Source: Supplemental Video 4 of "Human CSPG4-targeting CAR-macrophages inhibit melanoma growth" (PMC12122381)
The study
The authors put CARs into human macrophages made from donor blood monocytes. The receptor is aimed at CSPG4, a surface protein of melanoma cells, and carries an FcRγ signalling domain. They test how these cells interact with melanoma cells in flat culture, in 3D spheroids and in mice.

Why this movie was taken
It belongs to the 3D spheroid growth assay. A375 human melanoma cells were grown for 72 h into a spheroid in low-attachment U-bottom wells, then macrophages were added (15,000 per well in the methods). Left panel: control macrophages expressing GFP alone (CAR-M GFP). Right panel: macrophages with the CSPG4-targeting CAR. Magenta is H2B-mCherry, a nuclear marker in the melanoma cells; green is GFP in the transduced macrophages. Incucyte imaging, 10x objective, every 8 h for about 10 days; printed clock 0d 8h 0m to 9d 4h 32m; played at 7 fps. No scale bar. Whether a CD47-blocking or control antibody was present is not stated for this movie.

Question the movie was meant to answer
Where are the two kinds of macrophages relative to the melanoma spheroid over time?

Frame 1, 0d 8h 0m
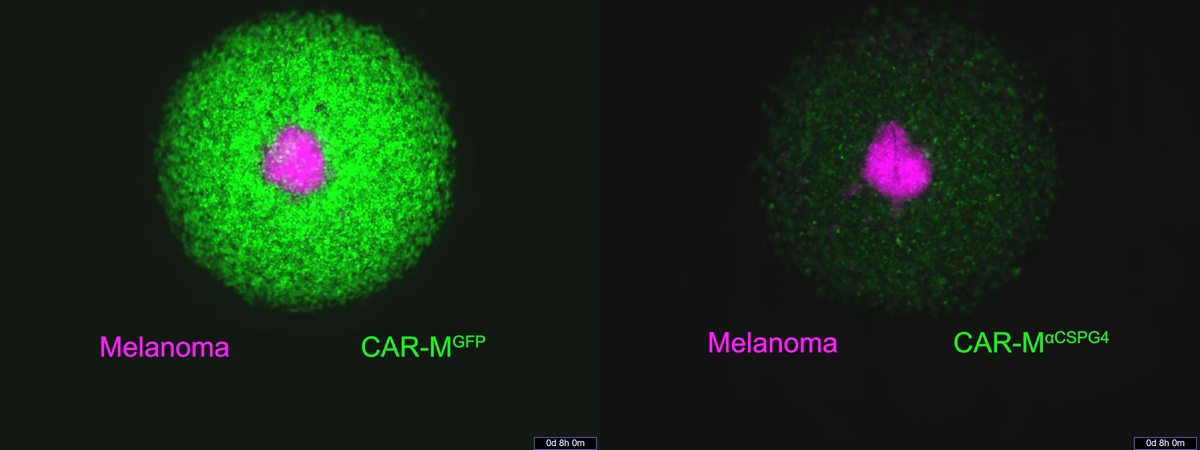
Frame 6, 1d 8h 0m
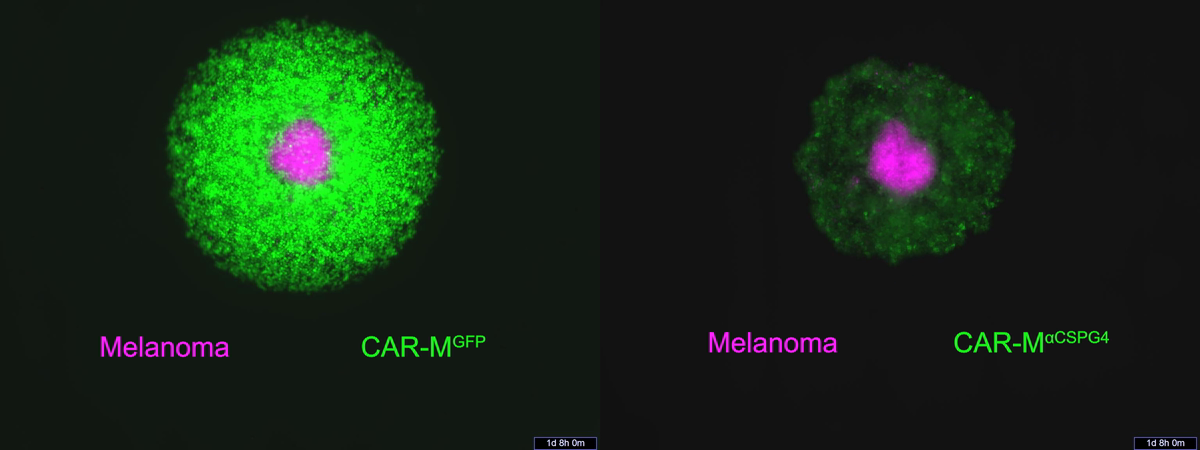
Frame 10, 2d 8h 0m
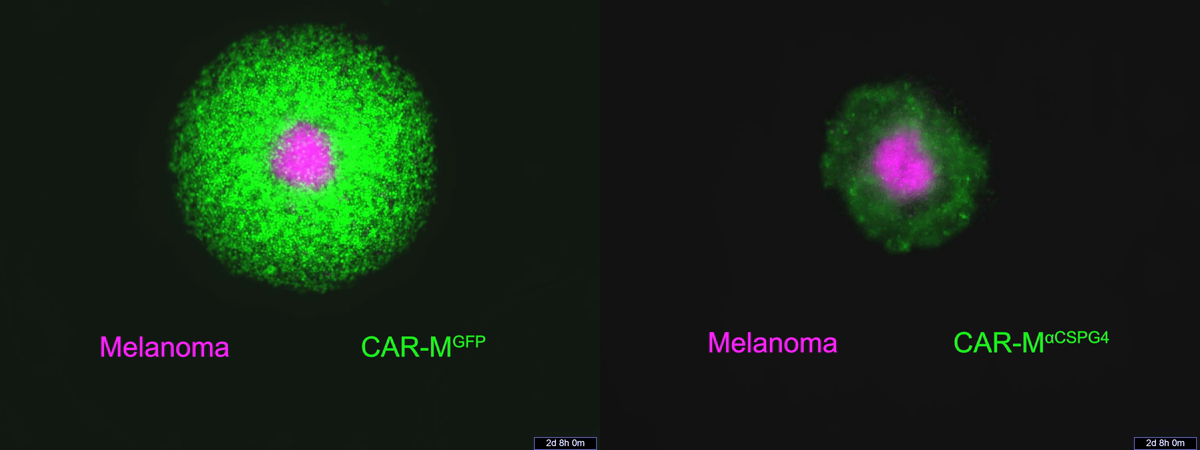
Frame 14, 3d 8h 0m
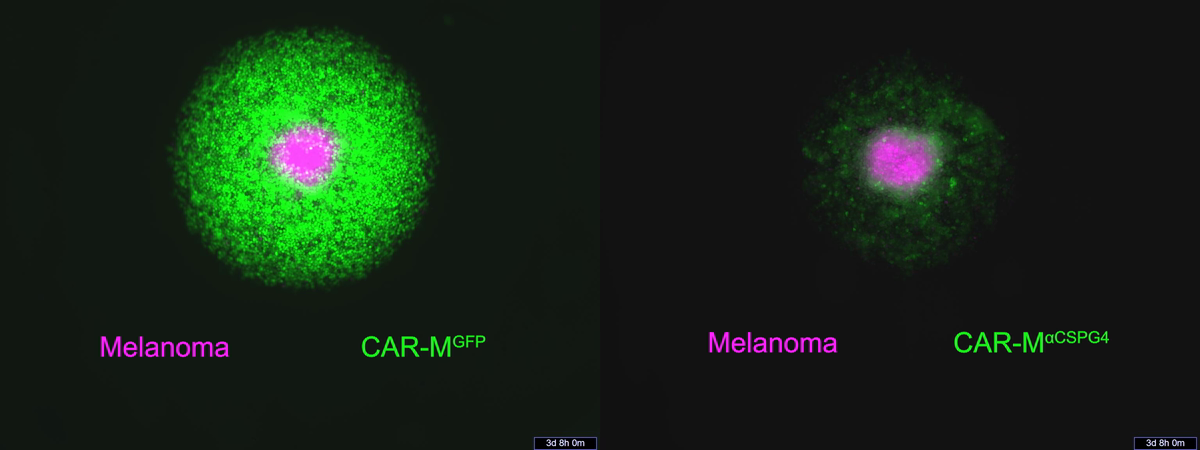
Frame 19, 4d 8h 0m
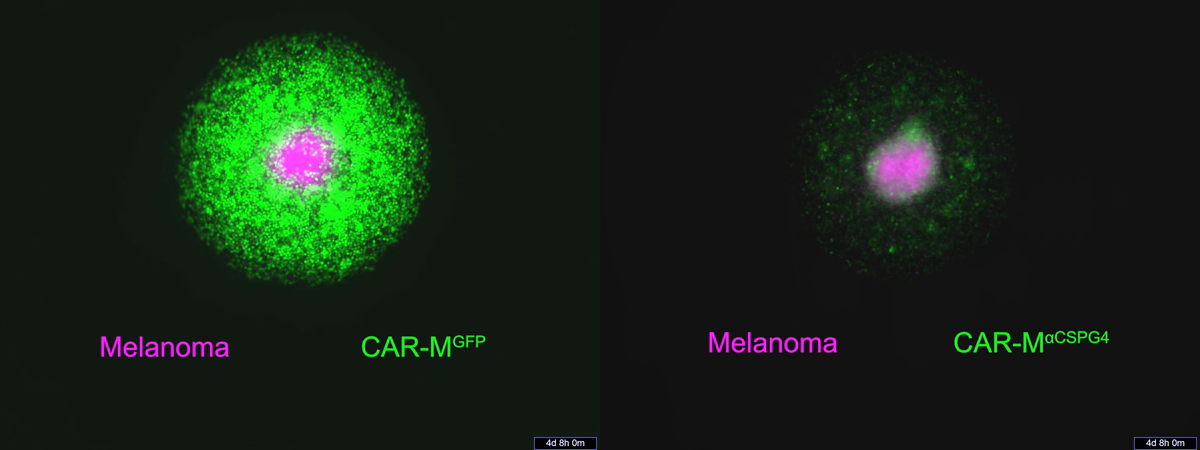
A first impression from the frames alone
CAR macrophages behave like a contractile tissue that retracts, develops a faceted margin, then loses cohesion within about a day. Seen: the CAR macrophage field shrinks to about a third of its starting footprint by 2d 8h. From about 1d 8h to 2d 0h its margin has corners joined by flatter stretches. It frays at 2d 16h, opens gaps at 3d 0h and is a wider scatter of separate cells and clumps at 3d 8h. Inference: corners with flatter spans suggest a sheet under tension held back at a few sticking points, comparable to active dewetting of a cohesive layer; later failure of adhesion or tension would let the cells spread again. Contact with CSPG4 cannot directly explain retraction of cells far from the tumour, so tonic CAR signalling, a relayed soluble signal or a preparation difference is needed. The background, which asks only about position, does not predict this reversal.

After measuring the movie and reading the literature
Anti-tumour macrophage sheet shrinks, then loosens and scatters
In the single well shown, macrophages carrying the melanoma-targeting receptor drew together within about two days from a wide disc into a patch a third of its area, then frayed and spread out again, with the largest step of the spreading falling in an interval when both wells seem to have been disturbed, probably by the scheduled medium change.

What cannot be tested comes first. There is one CAR well and one control, no no-tumour well, no viability marker and no force measurement. The one test of inward flow, patch tracking, matched no better than a mirrored null. A contractile tissue under tension is therefore an idea, not a result.

What is seen is clear. In 1 of 1 CAR wells the macrophage disc shrinks to 34% of its area by 56 h; the 1 control keeps 79%. The radius holding 90% of the green signal outside the tumour falls from 140 to 79 px, against 136 to 119 px in control. Total green signal falls only about 12%, though the part outside the tumour falls 29% as more lies over the tumour. From 16 to 40 h the edge is continuous with almost no detached specks. Freely migrating cells would be expected to leave stragglers, so a cohesive layer is the simpler reading, by inference.

The margin has corners: sharp points take about a quarter of the outline against 4-8% in control. The spans are concave, not flatter than control, and the CAR margin was already rough at 8 h. Sticking points are possible; uneven density would do as well.

The reversal has two parts. Between 56 and 72 h, specks in a fixed zone outside the sheet rise from 19 to 82, some beyond the 40 h edge, while control falls from 13 to 3; the rise outside the sheet holds in nine of nine settings. Tumour images stay closely matched then, so loosening probably starts unaided. From 72 to 80 h, when both tumours reorient or reshape and a medium change is due, about 70% of the zone's signal rise occurs. Handling probably drives that jump. Against this, the control did not spread, and the CAR field was smaller after the next likely medium change. Whether specks are living cells is unknown.

Why only the CAR well? Antigen-independent signalling of CSPG4 CARs in T cells and adhesion molecules raised in another CAR macrophage are leads. A preparation difference remains possible: GFP differs about seven-fold and the antibody is unstated.

The paper uses the movie for infiltration. Figs. 4 and 5 do not plot macrophage footprint, the supplementary methods do not measure it, and Supplemental Fig. 8 stills are listed for day 0, 8 h and day 10, though the images could not be opened. Compaction in low-attachment wells is a known kind (abstract). What is left as new is a temporary macrophage layer, in one well. The decisive test is replicate undisturbed wells without tumour, and with the tail-less CAR the authors already made.

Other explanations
1. Individual cells drawn to the tumour (chemotaxis, adhesion, infiltration). For: GFP over the tumour rises throughout; the paper shows CAR-dependent attachment. Against: edge moves in as one line with almost no stragglers at 16-40 h. Likely contributes; 25% as sole cause, since inward flow of the sheet itself could not be shown.
2. Settling down the U-bottom. For: control also shrinks, most in the first 8 h. Against: control loses only 21% by 56 h. 10% as sole cause.
3. Preparation difference (donor, viability, transduction, number of cells, GFP-negative cells, antibody). For: one well per arm; CAR GFP about 7-fold lower; antibody unstated. Against: similar starting discs. About 35% that the contrast is not due to the CAR.
4. Handling explains the whole reversal. For: medium replaced every 3 days; both tumours reorient at 72-80 h; about 70% of the zone-GFP rise falls there. Against: fraying rises at 56-72 h in 9 of 9 settings; slow spreading to 112 h. Against handling as a general scatterer: the next probable medium change (120-150 h) is followed by a SMALLER CAR radius (108.6 to 91.6 px), and the control did not spread at 80 h. CAR tumours also turn 15-20 degrees at undisturbed steps (24-32, 80-88, 88-96 h), so rotation alone is an imperfect sign. 25%.
5. Focus change. For: granularity rises at 72-80 h in both wells (0.149 to 0.254; 0.105 to 0.136). Against: control radius is unchanged (116.7 to 116.3 px) while CAR moves 14 px. 10%.
6. Death or debris rather than living cells spreading. For: specks are small and GFP outside the tumour keeps falling. Untestable without a viability marker. 25% for the specks.

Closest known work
Nearest opened: PMC12122381 (source): same wells, reports CAR-dependent attachment and infiltration; what is left as new is the temporary compaction of the whole macrophage layer and its later loosening.
PMC12631822 (opened): antigen-stimulated FcgammaRI CAR macrophages raise LFA-1 and integrin beta-1 and infiltrate spheroids; passages read show no macrophage sheet contraction.
PMC10156745 (opened): CSPG4 CARs cluster and signal without antigen in T cells; different cell and signalling tail.
PMC4694832 (opened): macrophages disperse carcinoma aggregates through ICAM-1/beta-2 integrin; the tumour disperses, not the macrophages.
PMC7787963 (abstract only): fibroblasts aggregate in low-attachment wells; same kind of compaction, another cell type.
PMC5896358 (abstract only): CD13 crosslinking aggregates monocytes; same class of response without a CAR.
PMC12442610 (abstract only): active wetting of breast spheroids, a physical analogue.
The limited searches found no active dewetting of macrophage sheets.

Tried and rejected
Patch tracking: recovers a planted 12% contraction, but real 8 h steps match no better than a mirrored null; not relied on. An earlier scale-fitting script returned no output. Flat-facet test: negative. Fading as the cause of shrinkage: rejected, though GFP outside the tumour does fall 29% by 56 h. Focus alone: rejected for radius. Detached-speck counts rechecked over nine threshold pairs; the 56-72 h CAR rise holds in all, but at the high sheet threshold control also shows many edge specks (59-78 at 56-72 h), without a comparable rise. CAR specks drop at 80 h in all nine settings because the spread field is then counted as sheet; the fixed-zone count avoids this (82 to 108). Control GFP saturates at 255, so its density is not used, only its edge.

